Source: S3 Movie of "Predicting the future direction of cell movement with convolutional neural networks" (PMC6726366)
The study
The authors train a convolutional neural network on single phase-contrast image patches of migrating cells and test whether it can tell which of four directions each cell will move in next. They use three cell types: NIH/3T3, U373 and hTERT-RPE1.

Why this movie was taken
It overlays the network's predictions on raw time-lapse images of hTERT-RPE1 cells (telomerase-immortalised human retinal pigment epithelium) on glass coverslips in medium with serum. The images come from the Cell Image Library. Phase contrast, 10x objective, no fluorescent marker and no treatment stated. Single panel. A box marks the patch given to the network, centred on the manually tracked cell; its colour and printed label give the predicted direction: red, upper right; blue, upper left; green, lower left; yellow, lower right. The true direction, not drawn, was defined by where the cell was once its net displacement exceeded 18 µm. Original images were 3 min apart, but displacement was evaluated at 15-min intervals; the movie's own frame interval is not stated. No clock or scale bar is visible.

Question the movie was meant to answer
How does the direction predicted for the boxed cell in each frame compare with where that cell goes afterwards?

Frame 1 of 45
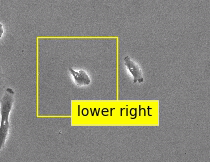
These are hTERT-RPE1 cells, epithelial by origin, but sparse enough here to crawl as individuals on glass. Such cells are known to move by polarising: Rac- and Arp2/3-driven actin assembly pushes out a lamellipodium, new integrin adhesions grip the serum-protein-coated glass, and myosin II contraction pulls in and releases the rear. Because front and rear differ in shape, a single image may reveal where a cell will go, and the network is being tested on exactly that.

The tracked cell already looks polarised. It is short and compact, tapering at its upper left to a narrow point that resembles a retracting tail, while its opposite end is broad and blunt, probably the protruding front. The prediction, lower right, follows this tail-to-front axis, though one frame cannot show motion, and the taper could instead be a thin protrusion. The bright halo suggests a fairly thick, incompletely spread body.

The nearby untracked cell is less decided: it is elongated, with a small phase-dark tip at one end and two at the other, possibly ruffles or small lamellipodia competing to become the front. A longer cell at the field's edge also bears a dark, blunt tip. The tracked cell touches no neighbour, so contact should not be steering it now.

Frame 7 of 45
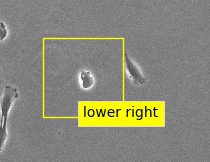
The tracked cell has completed a crawling step by extending its front and then pulling in its rear. A smooth, phase-dark lobe first grew from the blunt lower-right end while the narrow process stayed in place at the upper left, only thinning. Between frames 5 and 6 that process disappeared into the body, and the body shifted right and slightly down, where the lobe had been. This supports the earlier reading of the process as a tail. Its abrupt loss probably reflects myosin-driven contraction breaking the last rear adhesions. The lobe may be a lamellipodium, though its rounded outline could also suit a bleb.

The movement so far agrees with the prediction. The cell is now compact and bright-haloed with no spread front, but it has not become symmetrical: its granular part still lies at the upper end and its smooth part faces lower right and down, so some front-rear difference survives the release.

The untracked neighbour has resolved its indecision: its two lower tips merged into one broad edge while its other end narrowed, probably into a tail. The long cell's blunt tip has widened into a ruffled edge with little advance.

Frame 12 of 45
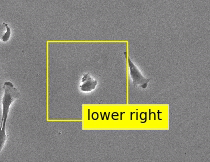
The tracked cell has spread its front again on the same side as before, so its polarity outlasted the compact stage that followed tail retraction. The smooth side, which never lost its place opposite the granular end, bulges rightward from frame 8, then widens into a fan whose lower and right margin is scalloped by frames 10 and 11 and smoother by frame 12. The narrower, granular part stays at the upper left as the likely rear. A broad, changing margin suits actin-driven ruffling better than a single bleb. The cell creeps about a fifth of its own length, down and right, in line with the unchanged prediction; persistent Rac activity at the front could explain this, but is not visible here.

The neighbour is stretching: its front advances while its thin rear tip stays put, probably held by old adhesions. Its broad edge now concentrates into one dark lobe, likely a ruffle. The long cell has spread a thin sheet beside its dark, now rounded tip and advanced slightly.

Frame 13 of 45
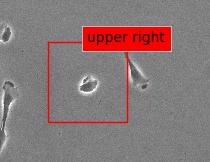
The tracked cell may be starting to reorient, drawing its granular rear portion into the body while its broad margin extends sideways. The granular cap is smaller and sits closer to the main lobe, so the cell is now a flattened oval with its long axis running from lower left to upper right. The margin advances slightly at the right, where protrusion is probably shifting along the existing front rather than starting a new one.

The prediction changes to upper right, matching the tilt of that axis, but the cell has so far shifted only slightly right and down. One small shape change cannot separate a real turn from passing front fluctuation, and an oval without a clear tail offers two plausible ends.

The neighbour barely advances. A paler band now separates its dark front lobe from the body, consistent with a thick ruffle beyond thinner lamella. At the field's edge, a small crescent keeps moving into view and its thin upper end merges into one compact, dark lobe; this is probably the leading margin of a cell still mostly out of view, gathering its ruffles into one front.

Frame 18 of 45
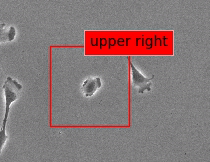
The tracked cell is re-spreading, and its protrusion is gradually concentrating at the upper right. Its bright halo weakens as it flattens, leaving a darker, thicker centre, probably around the nucleus, ringed by thinner lamella. By frames 17 and 18 a dark, thick ridge, most likely an actin ruffle, stands at the upper-right margin. It lies on the side predicted since frame 13, which strengthens the case for a turn. However, smaller irregular protrusions persist at the upper left and lower end, so competing edges remain. The cell has moved only slightly, mostly rightward and still a little downward, and has not yet confirmed the upward component. In other work, RPE1 cells that reorient also pause while new protrusions form (PMC11509677).

The neighbour's single front lobe breaks into several small ruffles and a thin side spike, while its narrow rear persists; front activity is spreading sideways with modest advance. The long cell's ruffle also widens and swings rightward ahead of paler lamella. At the field's edge, the advancing lobe moves further in with paler, thinner cytoplasm now visible behind it, as expected of a leading front.

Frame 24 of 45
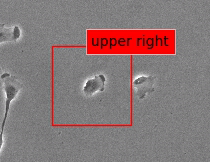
The tracked cell has settled on one front, and its small competing protrusions at the upper left and lower end have largely gone. Its ruffle lengthens into a dark crescent across the right side, set off by paler lamella from the thick body behind, then breaks up by frame 24 and persists mainly at the upper right. The cell shifts right with a first slight upward component, so the predicted turn gains support, though the step is still short. Rac-driven actin assembly is probably now confined to this side.

The neighbour releases its long rear: the tail shortens through frames 20 and 21 and is largely gone by frame 22. Its body rounds up at the rear while the front flattens into a broad, thin lamella, probably because contraction broke the old adhesions while the front stayed anchored.

The long cell's ruffle shrinks to its upper-left tip, undoing the rightward swing. The edge cell advances steadily, with more of its body entering view, confirming that its crescent was a leading front.

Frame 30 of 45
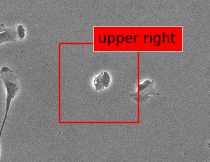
The tracked cell completes a second crawling step, turning its settled polarity into real movement toward the upper right, about two and a half times faster than in the previous interval. The surviving ruffle condenses into one dark cap, then widens along the front by frames 27 and 28, while the body stretches behind it to a pointed rear at the lower left. The rear starts to draw in from about frame 26 and moves fastest from 27 to 30, losing its point between 28 and 29 to leave a rounded, bright-haloed end. Protrusion followed by rear release matches the first step, probably again by myosin contraction against adhesions under the front, but this rear slides in over several frames instead of vanishing in one. RPE1 cells elsewhere also lengthen with a static rear while reorienting, then pull the rear in (PMC11509677). The net path is mainly rightward with a clear upward component, in line with the prediction. The dark front persists throughout.

The neighbour steers instead: ruffling moves from its right side to its lower edge, and by frame 30 parts of its margin have drawn into thin spikes, perhaps retraction fibres. The gap between the two cells narrows, but they do not touch. The long cell advances upward behind its ruffling tip, still trailing its tail.

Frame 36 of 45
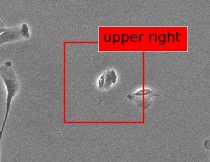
The tracked cell starts another crawling cycle without first losing its front, so its polarity now carries across steps. From frame 31 its dark leading cap separates from the granular rear as a pale band opens between them, probably thin lamella stretching behind a thick ruffle. From frame 34 the cap widens and its margin becomes jagged, suggesting renewed actin protrusion, while the rear follows only slowly. The cell creeps mostly rightward, with little net upward gain; its front tilts to the upper right, so the unchanged prediction fits its shape better than its path so far.

The neighbour's turn is now real movement. Its thick body follows the lower lamella down and flattens into a narrow lens across the rear, probably drawn in by contractile actin bundles along that edge. A side spike persists and ends in a dark tip by frame 36, possibly a small ruffle. The cells still do not touch, so contact repulsion cannot explain its turn. The long cell inches upward as its ruffle shrinks to a small knob.

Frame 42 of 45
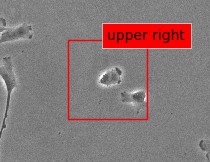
The tracked cell is reshaping for further movement: its front advances more than its rear, so it becomes a wedge with a broad front and a tapered lower-left end. The rear creeps forward until about frame 40 and then stalls while the front keeps going, so the stretch is slight, about a twentieth of the cell's length. The leading cap separates into bands by frame 39, then breaks into a large upper-right patch and a smaller lower one, probably actin ruffles on thin lamella. The cell shifts right with a clear upward component, so its path now fits the prediction better than in the previous interval.

The neighbour turns again. Its side spike widens into a ruffled front, supporting the earlier guess of a ruffle at the tip, while the lower lamella shrinks to a faint remnant with a dark tip. Between frames 41 and 42 the opposite end pulls in and the body thickens and shifts toward the new front, probably by myosin contraction. One protrusion may be outcompeting another for actin and membrane tension, though the lower one is still present. The cells are closer but still do not touch.

The long cell's knob spreads into a broader, patchy edge and advances.

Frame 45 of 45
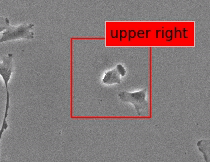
The tracked cell concentrates its protrusion at one site and speeds up as it continues up and right. The lower ruffle fades from frame 43, while the upper-right patch grows into a smooth, dark lobe joined to the body by paler, probably thinner cytoplasm. One protrusion has probably outcompeted the other for actin and membrane, though a bleb could also look this smooth. The rear moves forward again, more slowly than the front and without an abrupt release. The path matches the prediction, as does the net course since frame 13, but the movie ends before this last prediction can be tested.

The neighbour's faint lower protrusion strengthens instead of disappearing: by frame 44 it is a pointed process joined to the body by a concave edge, probably under tension between adhesions. With its side front also held, the cell spreads into three corners and barely moves.

The long cell's body moves upward, drawing its anchored tail thinner, while its broad front narrows again to one dark tip.

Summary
Isolated RPE1 cells crawl by assigning different jobs to their two ends. The front protrudes and grips, probably by Rac- and Arp2/3-driven actin assembly and integrin adhesion, while the rear contracts and releases. No clock is visible, so times are frame numbers.

The tracked cell began with a narrow tail and blunt front, lost the tail abruptly between frames 5 and 6, then spread its front again on the same side (8–12). Around frames 13–18 it slowed and re-spread with competing protrusions. By frame 24 its ruffling had settled mainly at the upper right and the cell had lengthened by about a quarter, with a nearly static rear. The rear then drew in over frames 26–30 while the front persisted, and the cell moved about two and a half times faster than just before. It then crept mostly rightward (31–36) and rose further by frame 45 behind one dark lobe.

The neighbour repeatedly changed front and ended three-cornered and almost stationary. The long cell advanced while its anchored tail thinned. These shapes suggest protrusion, adhesion and contraction acting together; no molecule was imaged.

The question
The movie answers partly. For this one cell, the predictions agree with later movement except around the switch, where they cannot be judged. Without a scale the 18 µm criterion cannot be applied exactly, but displacement thresholds from about a third to two-thirds of the cell's length can be tried. Over that whole range, "lower right" in frames 1–8 is followed by movement right and down, and "upper right" from frame 16 onward, as far as it can be tested, is followed by movement right and up. This holds whether the cell's outline or the tracked box marks its position. Between frames 9 and 15, which include the switch at frame 13, the later displacement is close to horizontal, so the correct quadrant depends on the threshold and on how position is measured. The switch itself came before upward movement: the cell was still drifting slightly down until about frame 17, and clear upward movement began only after frame 24. Roughly the last ten to twenty frames are untestable because the movie ends too soon. One always-rightward cell cannot establish accuracy. The patch also holds other cues: the neighbour's tail tip crosses into it around frames 10–18, and its body from about frame 30.

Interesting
1. The tracked cell kept a smooth side and a granular side even when compact (6–8), spread its front again on the smooth side, and later kept its front through rear release (26–30). Polarity may be remembered through persistent Rac activity, adhesions or organelle position. I am moderately sure of the persistence, but not of its cause. Rac and centrosome reporters, with brief Rac photoinhibition, could test it.

2. The neighbour changed front without touching another cell (24–45), eventually extending a process toward the tracked cell. The front changes are clear; attraction is only a guess, since competition between protrusions is equally plausible. In neutrophil-like cells competing fronts are resolved late, as stretching weakens them (PMC10150694); whether RPE1 cells do the same is not shown here. Many isolated and paired cells could be compared, alongside membrane-tension measurements.

3. The tracked cell slowed, lengthened with a still rear, then pulled the rear in as it set off in the new direction (13–30). Reorienting RPE1 cells in other work do much the same (PMC11509677). A dark cap stood at the upper right from frame 18, just as the downward drift ended and about six frames before the path clearly rose. Such caps, probably thick ruffles, may be an early steering cue, and perhaps one the network uses, but the prediction had already changed at frame 13, before the cap appeared, so it cannot have been the only one. I am fairly sure of the sequence in this one cell, but less sure the caps are ruffles rather than blebs. F-actin and membrane imaging, and masking caps in the network's input, could test both ideas.

